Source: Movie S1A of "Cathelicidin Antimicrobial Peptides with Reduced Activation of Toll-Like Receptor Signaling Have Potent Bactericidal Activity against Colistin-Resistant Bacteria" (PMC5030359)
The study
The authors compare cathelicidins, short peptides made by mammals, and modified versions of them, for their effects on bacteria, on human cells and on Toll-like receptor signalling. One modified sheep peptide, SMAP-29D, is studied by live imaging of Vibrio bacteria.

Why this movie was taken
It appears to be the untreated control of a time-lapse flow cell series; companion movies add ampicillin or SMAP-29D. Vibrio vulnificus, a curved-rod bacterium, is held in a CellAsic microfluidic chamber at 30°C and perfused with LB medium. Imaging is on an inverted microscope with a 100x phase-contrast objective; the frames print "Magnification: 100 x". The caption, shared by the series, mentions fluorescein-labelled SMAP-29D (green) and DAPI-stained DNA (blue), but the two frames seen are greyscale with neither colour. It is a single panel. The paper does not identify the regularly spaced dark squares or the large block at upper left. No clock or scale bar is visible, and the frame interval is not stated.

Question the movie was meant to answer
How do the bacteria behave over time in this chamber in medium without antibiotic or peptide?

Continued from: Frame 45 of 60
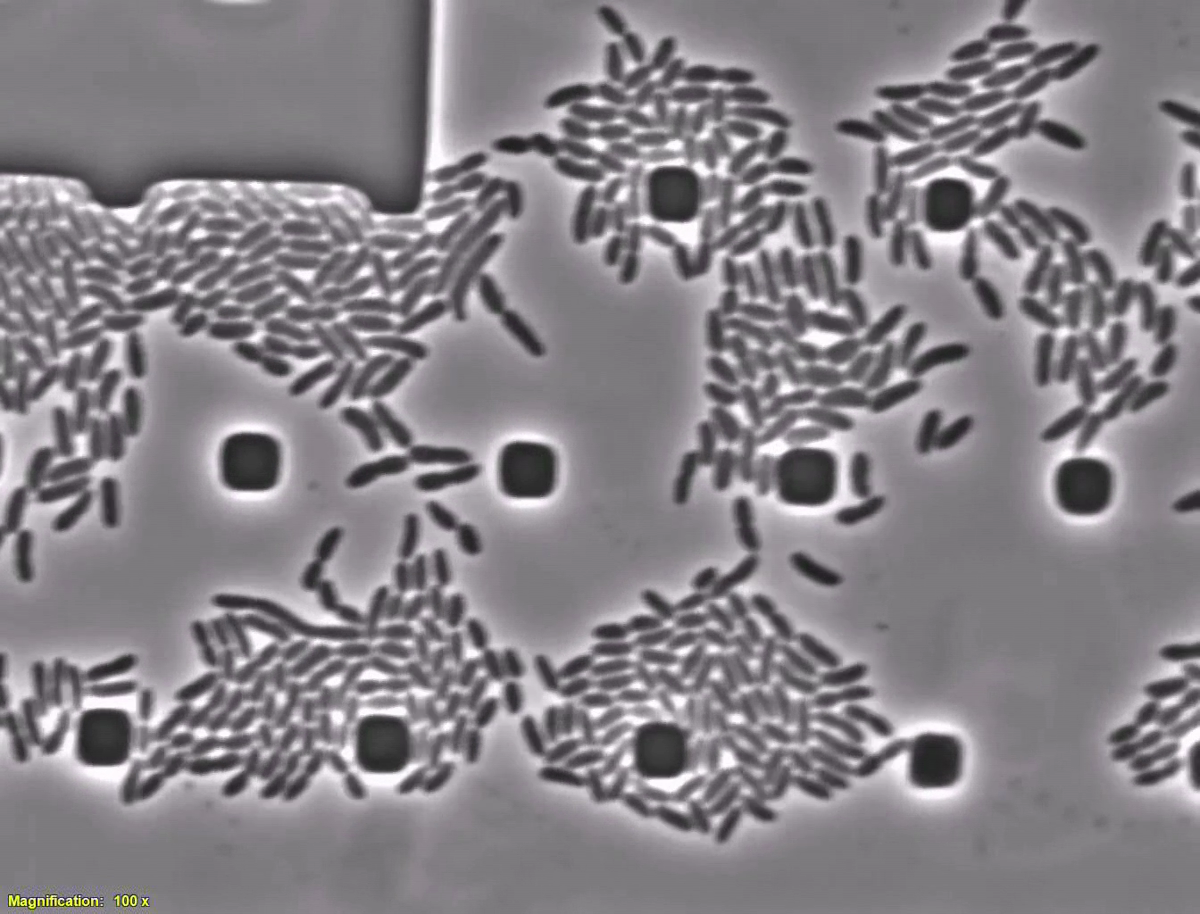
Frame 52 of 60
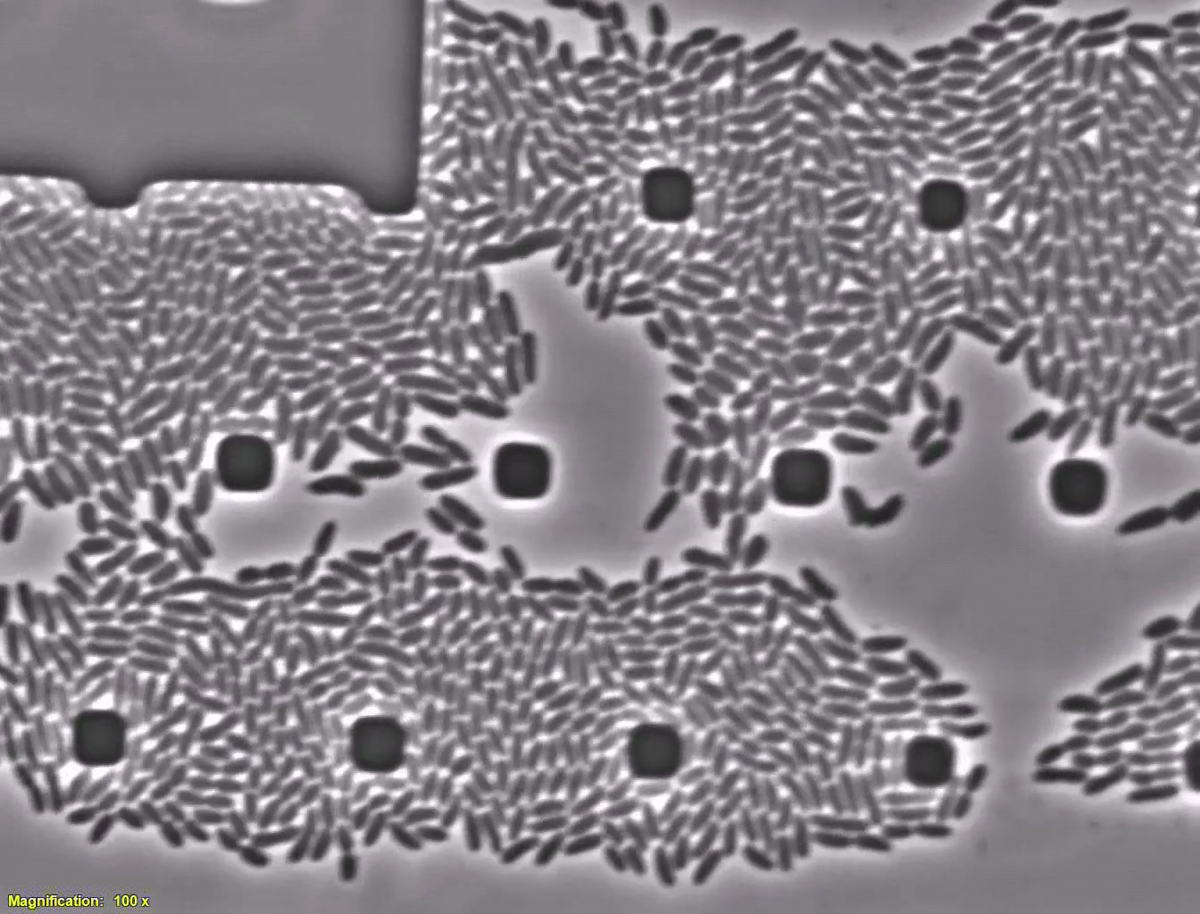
Unhindered growth now turns separate microcolonies into two broad sheets. Cell number roughly doubles in seven frames while the covered area grows by only about one-half to three-quarters, so there is still no clear sign of nutrient limitation, but cells are packing more densely and are on average slightly shorter. The large lower colonies join first, take in the family at the left post and surround the post at their right. The upper families fuse soon afterward, and lastly the block's sheet bridges down to the lower one past the left post.

The cells still form essentially one layer, probably because the low ceiling forces growth sideways. Neighbours form locally parallel patches whose directions change between patches and around posts, as expected when rods elongate and push against one another. Cells inside the sheets must therefore be driving expansion along with those at the rim.

The filament releases an ordinary-length cell from its other end at frame 46 and probably another from the first end near frame 50. It regrows what it sheds, staying at least three neighbour lengths long as it is pressed into the lower sheet and covered. A rod abruptly appears above the left post and is soon absorbed, so dispersal persists within a mostly growth-driven spread. I see no lysis.

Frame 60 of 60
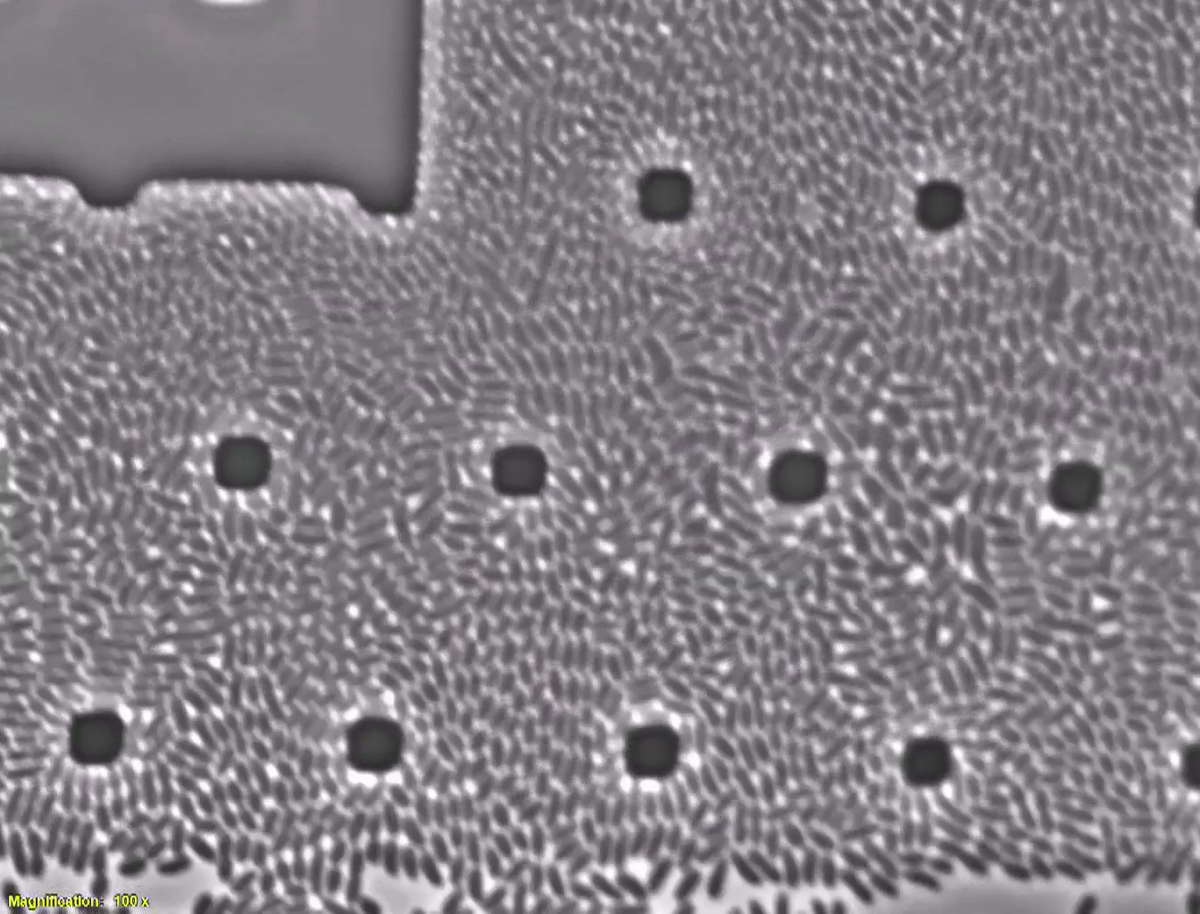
The untreated *Vibrio* population now fills nearly all the open space in view, as growth joins the sheets into one crowded lawn. The right-hand colony meets the lower sheet first, the gap beside the second middle-row post closes next, and the largest gap, between the two right-hand posts, closes last and fast. This quick finish fits many interior cells elongating at once and pushing the rims inward. The bent pair in that gap folds into a small cluster of side-by-side cells before being absorbed, again supporting the hinge idea.

Cells in the final lawn look shorter and more tightly packed. They may be dividing at smaller size as nutrients or space run short, or tilting under compression, which would foreshorten them; a few blurred patches hint at overlap. Since cells now extend beyond the view, covered area no longer tracks growth.

I see no lysis, though crowding could hide isolated deaths. The control baseline is sustained proliferation with only rare filaments.

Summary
*Vibrio vulnificus* rods take up LB nutrients, lengthen, constrict at midcell and split, and their growth then pushes neighbours apart. About a dozen founders (frame 1) become about 26 cells by frame 9, 60 by frame 22 and 130 by frame 30. The population doubles about every ten frames at first and every seven to eight frames from frame 22 to 52, if frames are evenly spaced; the first few are slightly out of order. The frame interval is unstated, so I cannot give minutes. Sisters stay joined at their new poles, bend there (frames 5–14) and fold side by side, turning chains into microcolonies (frames 18–34). This probably reflects weak pole links buckling under growth. Some daughters come loose and found or join other groups (from frame 20). Microcolonies touch by frame 45, merge into broad sheets by frame 52 and nearly fill the view by frame 60. Most growth stays in one layer, probably because the ceiling is low, and neighbours align in local patches. One slow-dividing line of cells becomes a filament by frame 42 and sheds ordinary-length cells from its ends. I saw no lysis.

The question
This movie answers the question clearly for overall behaviour: without drug or peptide, the bacteria grow and divide repeatedly, remain intact and fill the chamber. Frames 1, 9, 14, 22 and 30 show the early doublings; frames 34, 45, 52 and 60 show colony growth and merging. Most families remain near their founders, with some dispersal. The answer is partial for rate and fate. Without a clock, growth cannot be given per hour; after merging, cells leave the view and late slowing cannot be excluded. No death stain was visible, and crowding could hide isolated deaths. As a baseline it makes the companion movies readable: with ampicillin the rods balloon into large spheres instead of multiplying, and with SMAP-29D they show no comparable growth, although the movies' frame intervals may differ.

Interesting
One central cell lengthens to about twice its neighbours (frames 19–30) and divides unequally (frames 30–31). Its long descendant reaches about four neighbour lengths (frame 42), then releases normal-length cells from one end (frame 43), from the other (frame 46) and probably again near frame 50, regrowing each time. Division is delayed in this line but not lost, possibly after spontaneous DNA damage. I am confident of the unequal cuts at frames 31, 43 and 46, but not of their cause. FtsZ, nucleoid and SOS reporters would test it.

Daughters come loose from families and come to rest one to a few cell lengths away (frames 20–42), most of them toward the lower posts but a few the other way. Weak flow probably carries many; brief swimming or pushing could explain the exceptions. I am confident that cells relocate, but unsure how. Faster imaging, flow-tracer beads and a flagellar mutant would separate these possibilities.

Cells inside the final lawn look shorter than in frame 45, and the shortening is already under way by frame 52, while many at the open lower rim look longer and darker and point outward (frame 60). Local crowding or nutrient depletion may reduce cell size; tilting and overlapping halos are alternatives. My confidence is low to moderate. Membrane-stained three-dimensional imaging at several LB flow rates would help.

